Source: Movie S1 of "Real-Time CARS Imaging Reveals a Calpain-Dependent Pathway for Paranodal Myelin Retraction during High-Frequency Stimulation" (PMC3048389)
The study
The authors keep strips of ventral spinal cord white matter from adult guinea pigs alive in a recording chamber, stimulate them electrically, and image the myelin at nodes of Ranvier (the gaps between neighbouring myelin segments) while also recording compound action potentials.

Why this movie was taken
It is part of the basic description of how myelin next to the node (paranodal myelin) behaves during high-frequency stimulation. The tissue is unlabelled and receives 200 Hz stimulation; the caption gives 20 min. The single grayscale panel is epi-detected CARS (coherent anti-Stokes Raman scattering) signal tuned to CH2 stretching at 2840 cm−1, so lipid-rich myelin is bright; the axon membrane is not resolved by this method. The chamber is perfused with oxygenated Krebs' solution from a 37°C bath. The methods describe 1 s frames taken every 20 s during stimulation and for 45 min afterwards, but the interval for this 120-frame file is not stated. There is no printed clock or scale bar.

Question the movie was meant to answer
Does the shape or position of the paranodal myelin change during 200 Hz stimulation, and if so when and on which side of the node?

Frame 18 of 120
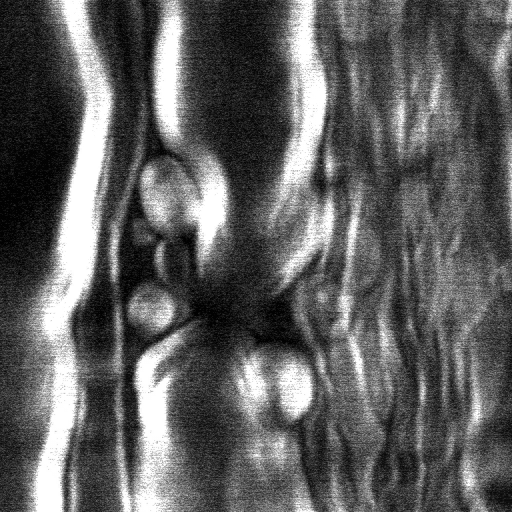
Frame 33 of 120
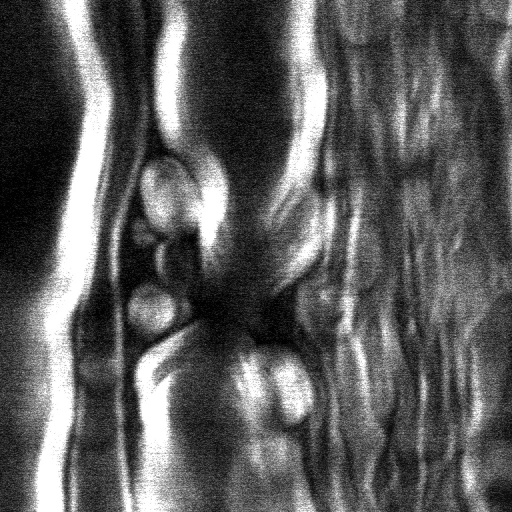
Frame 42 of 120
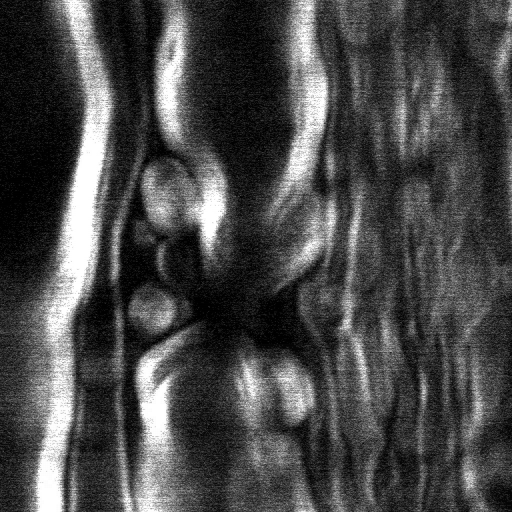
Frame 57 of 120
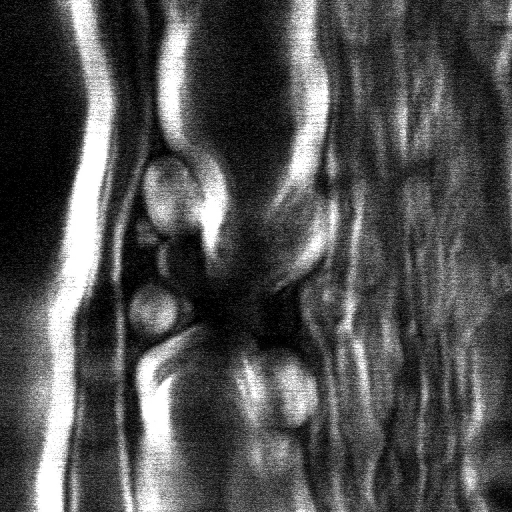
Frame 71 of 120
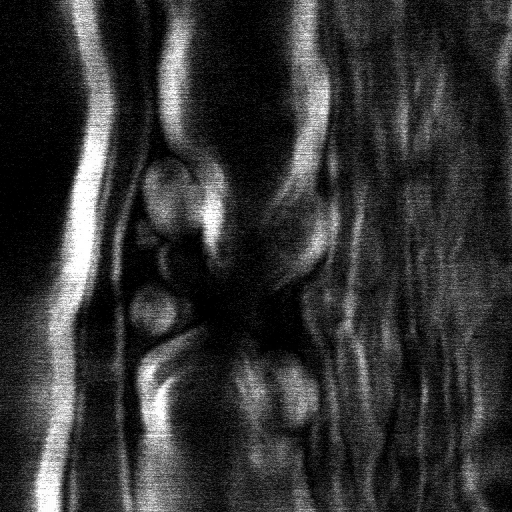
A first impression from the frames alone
A lipid-poor pocket travels along the myelin wall away from the node. Frames: a small dark spot with bright rims is inside the wall by frame 38. It lies farther from the node at frames 41-42 with a teardrop outline, is elongated and forked by frames 45-48, and is lost by about frame 57. Continuous bright myelin is left behind it. The large neighbouring fibre shows nothing similar. Knowledge: myelin contains cytoplasmic channels, and lamellae can split along intraperiod lines. Inference: a fluid or cytoplasm pocket may be driven along the sheath as the paranode shortens, then drain or close. Myelin that opens and reseals within minutes would be more notable than simple splitting. The alternative is an oblique, pre-existing split sweeping through a drifting focal plane.

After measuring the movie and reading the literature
A dark pocket travels along one myelin wall
In the one movie available, a tiny lipid-poor hole appeared inside one fibre's myelin wall and shifted about 5 micrometres away from the node in roughly two minutes, with unbroken myelin behind it, although a single optical plane cannot prove that it moved rather than a tilted split being swept through view.

What would decide this, a z-stack through the wall and an unstimulated movie, does not exist here; the paper has one movie and it shows one such event. So the claim is narrow: in one wall of one fibre, a dark pocket changes position along the sheath.

The pocket is real in the pixels. It appears in frame 36 in the left wall of the upper segment, just above the bend beside the large round body, and can be followed in consecutive frames. A kymograph shows one continuous, decelerating streak, from row 114 to row 38 by frame 48. The notch is 32-83 grey levels deep in most frames, against a typical 3 and a 95th percentile of 10 elsewhere. By the bar of Fig 2F this is about 5 micrometres. The inner face of the wall bulges as the pocket passes.

The ending needs correction. The pocket opens into a fork at the top edge, and a cleft stays there to the last frame. A second split appears in the same wall in frames 117-120. Myelin behind the pocket is too close to saturation to judge during passage, but in unclipped frames 71-73 that stretch is unbroken.

Did it move, or did a tilted split slide through view? With saturated pixels excluded, the target wall changed 3.5 times more than usual while the pocket ran, and all eight other regions, five of them on the same node, stayed at 0.74-1.14 times. That argues against whole-field refocusing. Against my reading: the wall drifts inward all through the movie, with a step just after passage; a square-root track, as a swept curved split could give, fits nearly as well as an exponential; and in a simpler comparison three neighbours were somewhat above their median. I put real displacement of an interlamellar separation at 55% and local sweeping at 35%. Contents, driving force and link to stimulation are untested.

The paper prints this node in Fig 2F. The 7.5 min panel shows the slit, unmarked; the text reports retraction here and splitting elsewhere. The match suggests about 10 s per frame. The nearest opened precedent is glutamate-induced splitting that starts at paranodal loops and extends toward the internode. What remains new is a closed pocket shifting within minutes with unbroken myelin behind it. I rate it as a new variant of known splitting, worth a rapid z-stack with and without stimulation.

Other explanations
1. A curved oblique split, or fork of overlapping lamellae, swept through the plane by local roll, tilt or shrinkage of this wall: about 35%. For: slow fibre drift, signal falling from mean 128 to about 60-80, square-root track, fork at the end, outer-edge step after passage. Against: compact shape, and 5 of 5 other regions of the same node show no matching burst.
2. Whole-field focus drift or stage motion: about 7%. Against: right field was at the 0-17th percentile throughout; no registration jump and no sharpness step beyond the slow trend. Caveat: blurring shows the left-fibre metric is weak (0.0047 to 0.0068 for 1 to 3 px), others better (to 0.0225 and 0.0119); blur is only a proxy for defocus.
3. Noise, saturation or encoding artefact: about 3%. Against: smooth track over many frames, and the slit is in the published still.
Laser damage as the cause of a real split cannot be tested here.

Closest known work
Nearest: PMC2725320 (Fu 2009, passages opened), same method and laboratory: under glutamate, splitting starts at paranodal loops and extends toward the internode at about 60 min, none in controls. Same: outward progress of a myelin split. Left as new: a closed pocket that shifts within about 2 min with unbroken myelin behind it, in 1 wall.
PMC3048389 (source, opened): same node; prints the slit without comment; reports splitting and retraction, not travel; cites earlier EM of paranodal vacuolization after high-frequency stimulation of peripheral nerve (that paper not opened).
PMC13533835 (TRAM, passages opened): labelled peroxisomes move inside myelin cytoplasmic spaces, modulated by activity; not an opening in a bright wall.
PMC7337504 (not opened, abstract opening): activity-related disruption and periaxonal swelling without NKCC1b.
PMC8895267 (not opened, abstract opening): myelin vacuoles after cuprizone, by electron microscopy.

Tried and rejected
Rejected: noise or saturation as the source; whole-field motion (registration smooth through the event); a sudden global focus change. The first difference-of-Gaussians tracker picked up wall edges in its null (95th percentile 19.7), so the two-sided notch measure was used. Notch kymographs of the left fibre, right wall and lower left wall show stationary bands and no travelling streak (0 of 3), but these walls are partly saturated and their centrelines cross other edges, so this absence is weak. Their band depths (24-39) are comparable to the weaker target notches; what sets the target apart is its movement. Eight literature searches found no travelling myelin pocket.

